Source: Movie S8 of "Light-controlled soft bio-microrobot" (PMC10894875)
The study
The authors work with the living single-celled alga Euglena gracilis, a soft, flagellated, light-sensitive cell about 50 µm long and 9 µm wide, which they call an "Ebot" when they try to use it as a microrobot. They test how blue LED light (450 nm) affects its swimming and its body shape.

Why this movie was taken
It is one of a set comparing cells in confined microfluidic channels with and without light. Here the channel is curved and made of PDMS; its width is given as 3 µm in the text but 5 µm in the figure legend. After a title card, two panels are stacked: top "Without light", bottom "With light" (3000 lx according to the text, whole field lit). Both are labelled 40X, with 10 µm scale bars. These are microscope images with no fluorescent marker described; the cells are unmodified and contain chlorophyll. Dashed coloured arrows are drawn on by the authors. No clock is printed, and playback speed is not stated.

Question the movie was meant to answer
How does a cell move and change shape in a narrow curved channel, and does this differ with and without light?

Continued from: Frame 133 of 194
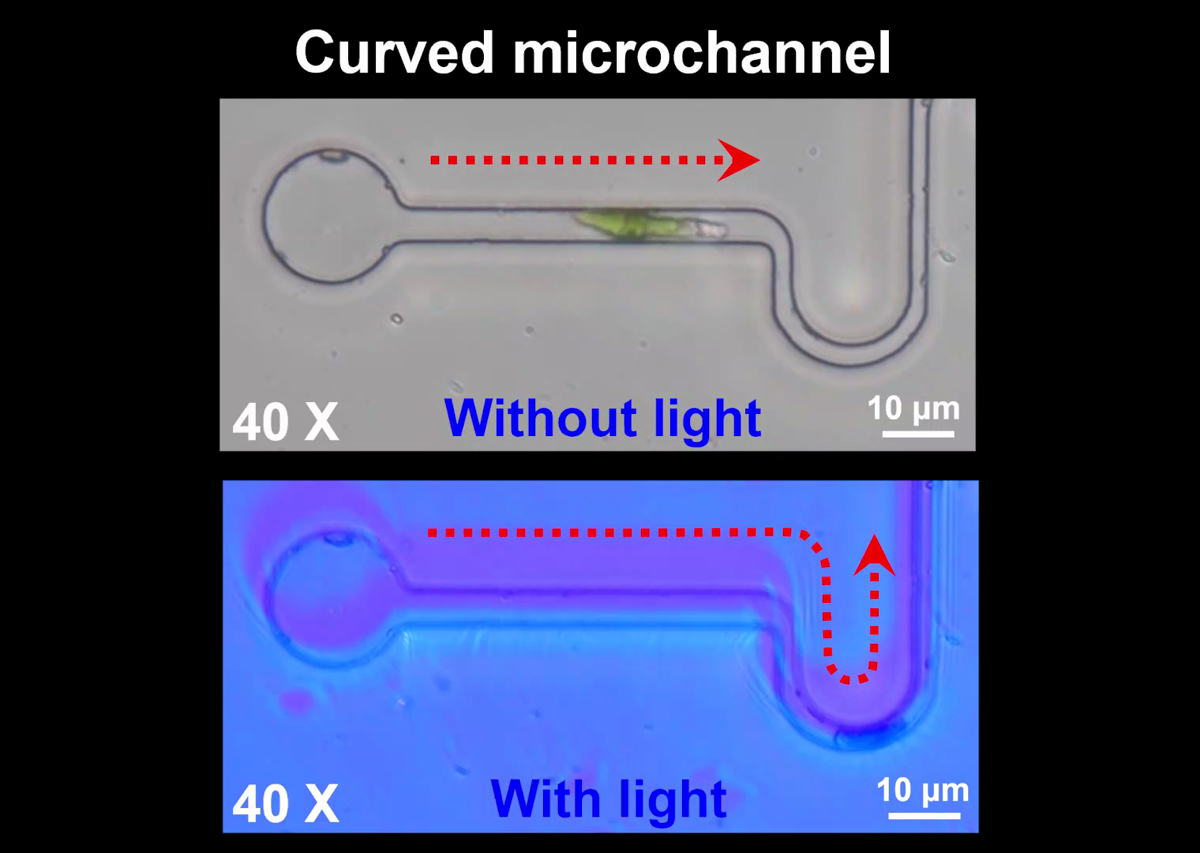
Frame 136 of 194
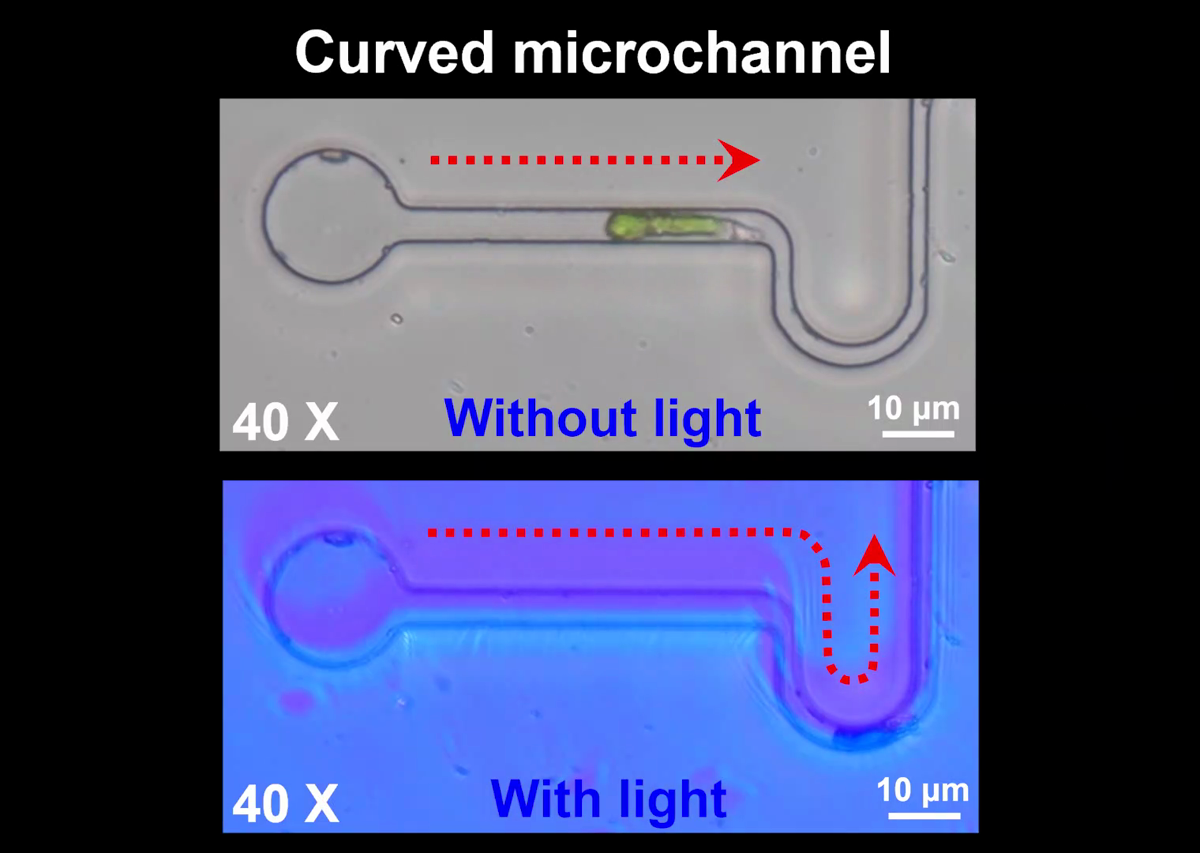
The unlit cell repeats its forward step past a swelling, then partly loses it. Its length stays near 22 µm while both ends advance about 7-8 µm, bringing the clear tip to the outer wall of the corner; the whole cell then slips back about 3 µm, for a net gain of roughly 4-5 µm. Meanwhile the tapered tail disappears and the swelling becomes a rounded rear end. That swelling finishes close to where it started in the channel, so the body has moved forward past it, as in its larger surge some 30 frames earlier and the reverse of its backward steps. Pellicle sliding probably sends this grip rearward through the cell, but the surge could also be flagellar pulling. The slip carries the swelling back too, so its hold is imperfect.

The cell in the light panel keeps its rear in place in the U-bend under continuous blue light. Its front re-extends by about 2 µm, so the cell begins to lengthen again although the light stays on. Light is neither holding it rounded nor producing obvious forward travel here.

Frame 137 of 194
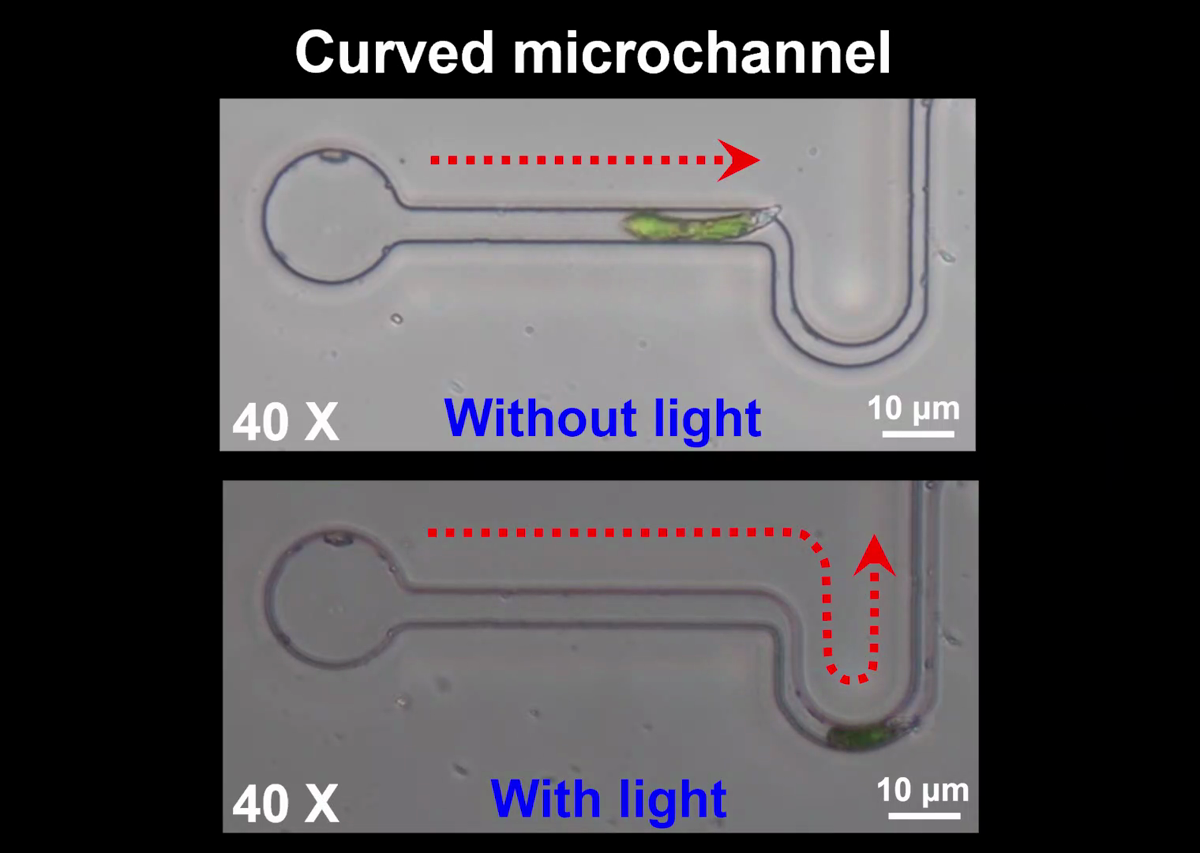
The blue light goes off and shows that the cell in the light panel has not stayed rounded. Its chloroplast-packed rear is still in the same part of the U-bend, but a clear tip again projects about 3 µm ahead of it, making the cell roughly 13 µm long compared with the 10 µm plug seen before this exposure. Pellicle sliding has probably pushed cytoplasm back into the front. Most of this re-extension must have happened while the light was on, so illumination does not hold the cell contracted. Any light-driven rounding would have to be a brief response that adapts, and an ordinary metaboly cycle fits equally well. The chloroplasts look darker only because the whole field is dimmer.

The unlit cell regains most of its last slip: rear and tip both advance about 2–2.5 µm, so it moves as a whole. Its rounded rear swelling spreads into a smooth spindle, and the body arches with its middle against one wall and its tip overlapping the other at the corner. Bracing or flagellar pulling could drive this.

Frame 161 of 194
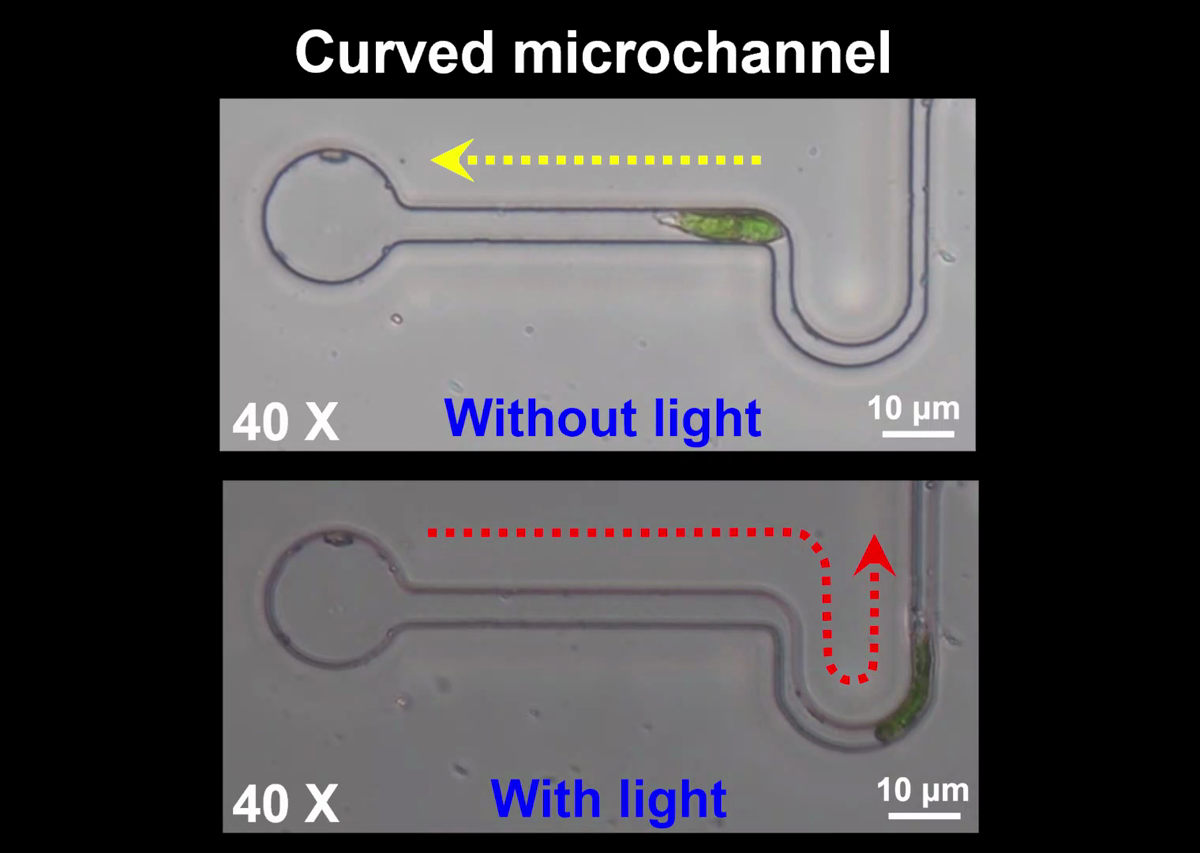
The unlit cell apparently reverses its polarity at the corner instead of entering the narrow channel. Its rear is drawn up while the clear tip bends over the wall outline, then the tip is withdrawn, leaving a 9 µm plug. A clear tip next emerges toward the chamber, retracts and extends again, leaving the cell about 18 µm long with its chloroplast-packed end pressed against the corner. Pellicle sliding probably let the soft cell fold or rotate while compact, but the turn itself is not resolved; cytoplasm pushed into the old tail could look similar. The authors' reversed arrow anticipates a return, yet the cell centre has not moved back.

The cell in the light panel advances steadily through the U-bend with the blue light off. Its rear gains about 7 µm and its tip about 15 µm, lengthening it to roughly 20 µm as it enters the outgoing straight. Forward travel therefore does not need concurrent light, though an after-effect is possible. No travelling bulge is obvious, leaving flagellar pulling or subtle pellicle shear as likely drives.

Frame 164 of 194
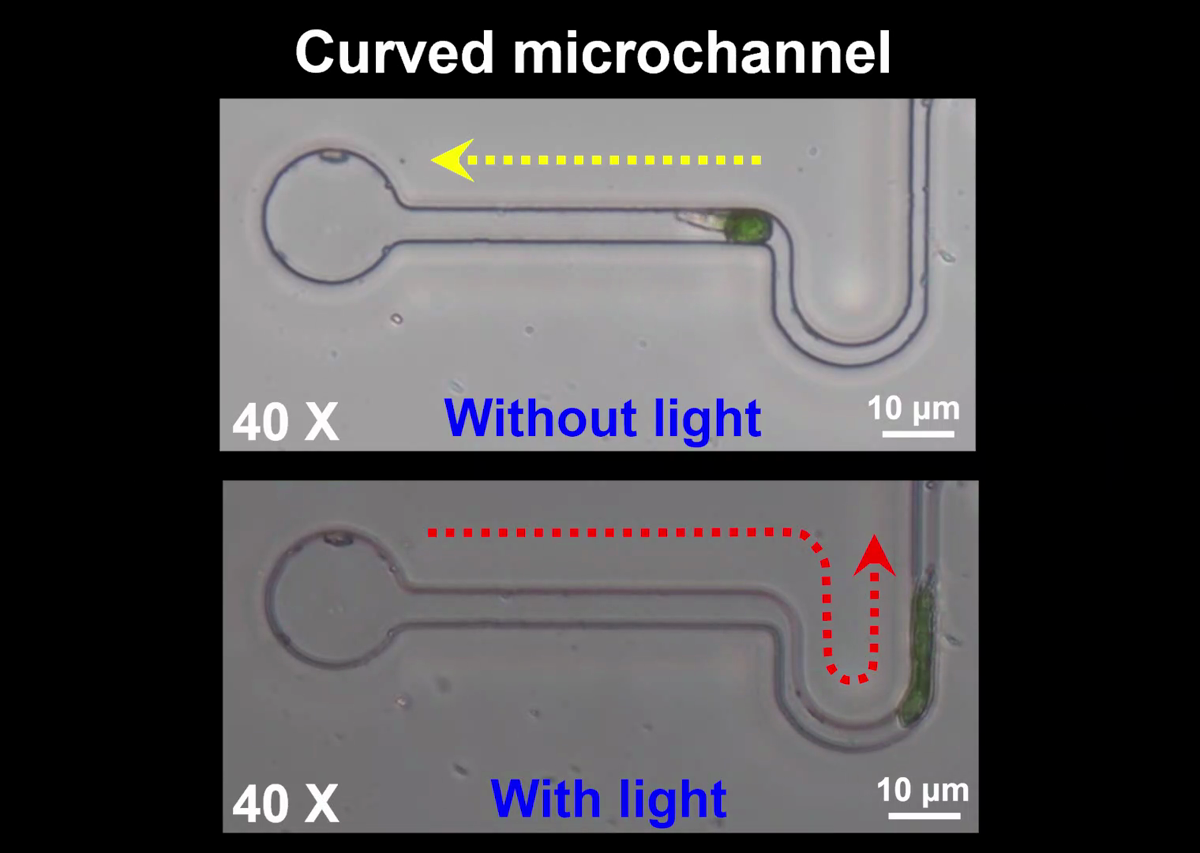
The cell in the light panel is exposed to blue light again and does not round up. While the light is on, its rear appears to stay put in the last part of the U-bend; by the time the light is off, the rear has come forward about 4–5 µm and the front about 6 µm, leaving a straightened body about 22 µm long, mostly in the outgoing straight. Earlier contractions around flashes therefore look less like a fixed light response. The step coincides with light-off, but the cell was already advancing in darkness. Flagellar pulling or hidden pellicle shear could drive it.

The unlit cell shortens from about 18 to 13 µm as its chloroplasts gather into a plug spanning the channel at the corner, with a slender clear end still pointing toward the chamber. Pellicle sliding probably packs the organelles there. The persistent clear end supports reversed polarity, but its tip draws back about 3 µm while the corner end comes in about 2 µm, so no return journey has begun.

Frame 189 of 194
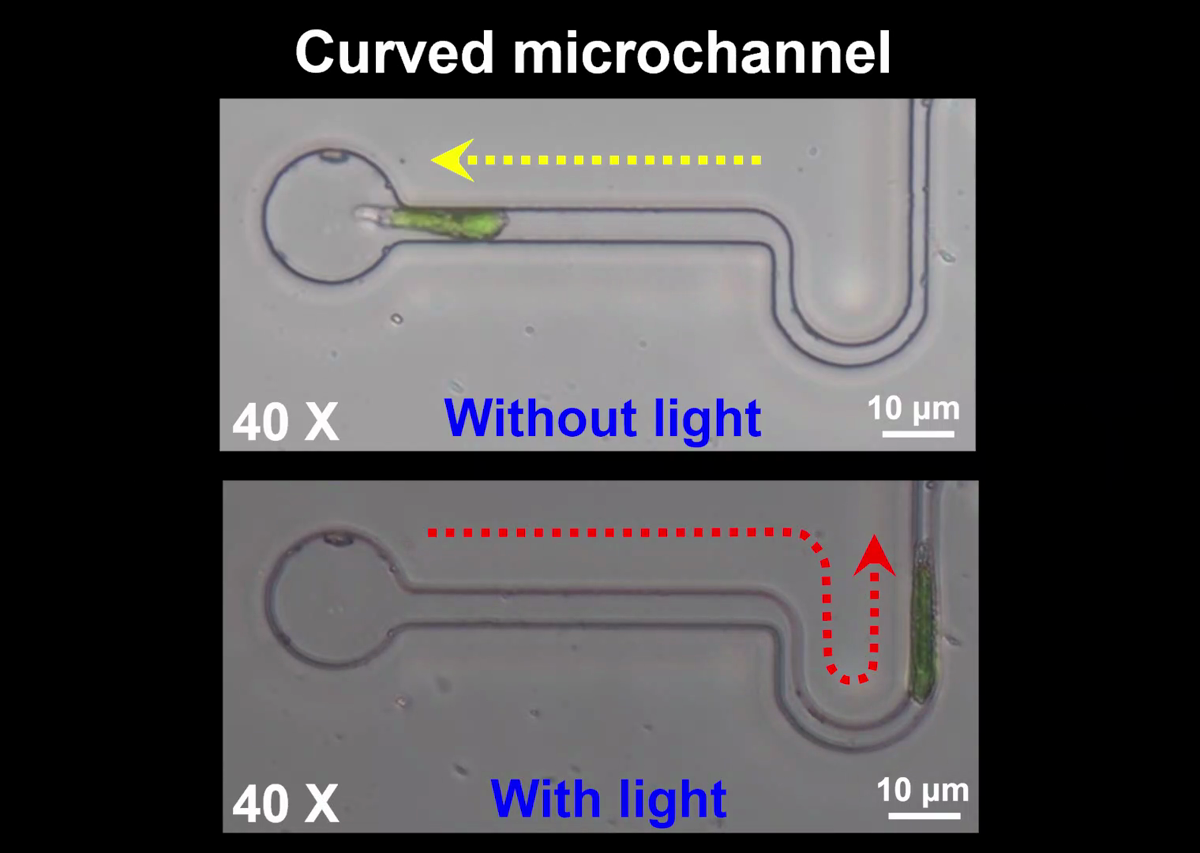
The unlit cell completes its turn-back and leaves the corner, travelling almost the whole straight channel to the chamber. It first lengthens, then shortens again into a plug about 9 µm long. A clear tip emerges toward the chamber while the rear stays at the corner, stretching the cell to about 18 µm. It then glides off at about 21 µm long, and over the last stretch both ends advance by the same 25 µm or so. The plump rear travels with the body instead of staying fixed against the walls, so flagellar pulling explains this run better than crawling, although no flagellum is resolved. The clear end leads throughout, which supports true reversed polarity over cytoplasm merely filling the old tail. Metaboly while compact probably allowed the turn.

The cell in the light panel, with no blue light visible, creeps only 3–4 µm farther along the narrow outgoing straight, still slender. The tight walls probably hinder it. The two cells took opposite routes, but one of each cannot show that light decided this.

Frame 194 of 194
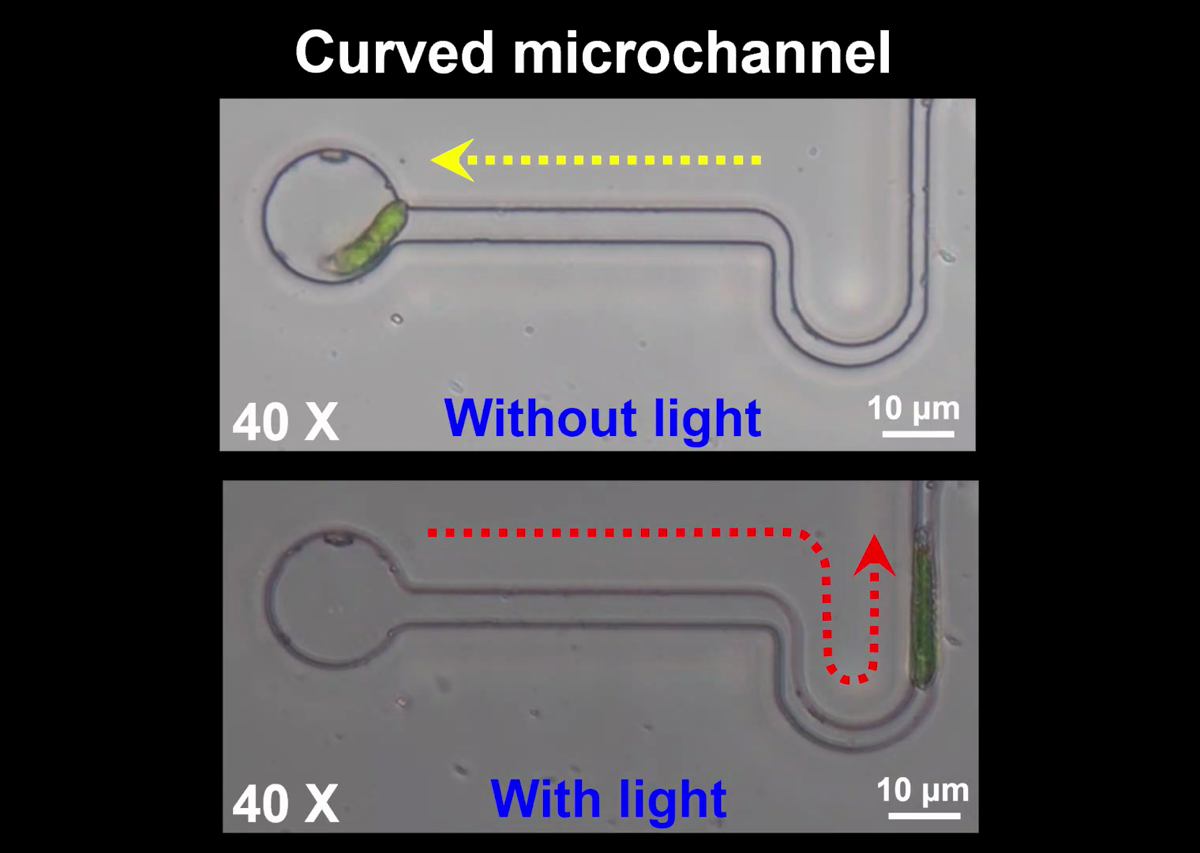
The unlit cell leaves the channel and curls up inside the chamber. It first slides in by about 7–9 µm at nearly constant length, then its clear tip swings about 8 µm across the chamber while the rear stays in the mouth. That swing fits rolling or steering by a flagellum at the leading end, although none is resolved. The rear then comes in, and the cell bends along the wall and shortens from about 21 to 15 µm. The chamber is only about 19 µm across, so the far wall probably stops the front while the rear keeps moving. The wall could bend the soft pellicle passively, but the shortening probably needs strip sliding.

The cell in the light panel, with no blue light visible, moves about 2 µm farther along the outgoing straight, still slender. The movie ends with opposite outcomes, but most of this cell's clearest advances came without visible blue light, so a lasting light effect and chance variation between two cells both remain possible.

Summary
*Euglena* combines flagellar swimming with metaboly, in which sliding pellicle strips reshape the soft cell. Flagellum and strips are unresolved, so both drives are inferred. No clock is shown, so times are frame numbers.

Frame 17 is a still; the clip starts at 18, with the unlit cell inside the channel mouth and the light-panel cell rounded in the chamber. Both travelled toward the corner. The light-panel cell threaded it (44–59), backing up briefly under light (55–58), glided into the U-bend (59–84), contracted and re-extended there (84–137), then advanced into the outgoing straight (137–164) and crept onward to 194. Its blue light was intermittent: frames 43, 55–58, 85, 131, 133–136 and 162–163.

The unlit cell stalled before the corner, repeatedly rounding and elongating. Its bulge stayed within a few µm in the channel while the body moved backward around it (84–92, 118–130) or forward past it (99–101, 133–135), suggesting a moving grip on the walls. It apparently reversed polarity (145–161), glided back at constant length (183–189) and bent against the chamber wall (194).

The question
The movie partly answers it. A soft cell can bend around the corner, slim to about 3 µm and travel the U-bend (54, 84, 161, 194), while metaboly in the wider channel can give little net travel (118, 130). The outcomes differ: only the light-panel cell passes the curve; the unlit one turns back (189, 194).

It does not show that light caused this. Each condition has one cell, the two began in different places and shapes, playback speeds are unknown, and the clearest advances came without visible blue light (18–42, 59–84, 137–161). Leftover cAMP is an unlikely explanation for these runs, since it falls to dark levels within about a second (PMC13024336), unless playback is greatly slowed.

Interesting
First, the unlit cell's nearly stationary bulge passed forward through its body as the cell moved backward, and rearward as it moved forward; the largest forward step moved its centre about 10 µm in two frames (99–101). Metaboly may therefore work as a reversible crawl, set by wave direction. I am moderately sure; tracking pellicle strips and wall forces in deformable channels, with the flagellum removed, would test it.

Second, the unlit cell apparently turned end for end while compact (145–150), offering escape from a dead end. I am fairly sure polarity changed, because the clear end led the return. Another movie of this paper (S5) supports it: a cell with a flagellum visible at its narrow end folds, rounds up and re-extends in nearly the opposite direction. Imaging the flagellum and eyespot at high speed in the channel would show the turn.

Third, the light-panel cell drew its front in by 3–4 µm around three of five exposures (55–56, 85–86, 131–132), but not at 43 or 162–163, and it re-extended during continued light (135–136). This could be a brief, adapting response, but confidence is low because it rounded as tightly without light (105–110, 122–127). Randomly timed pulses on many cells, imaged through a filter blocking blue, with photoactivated cyclase knockdown, would test it.

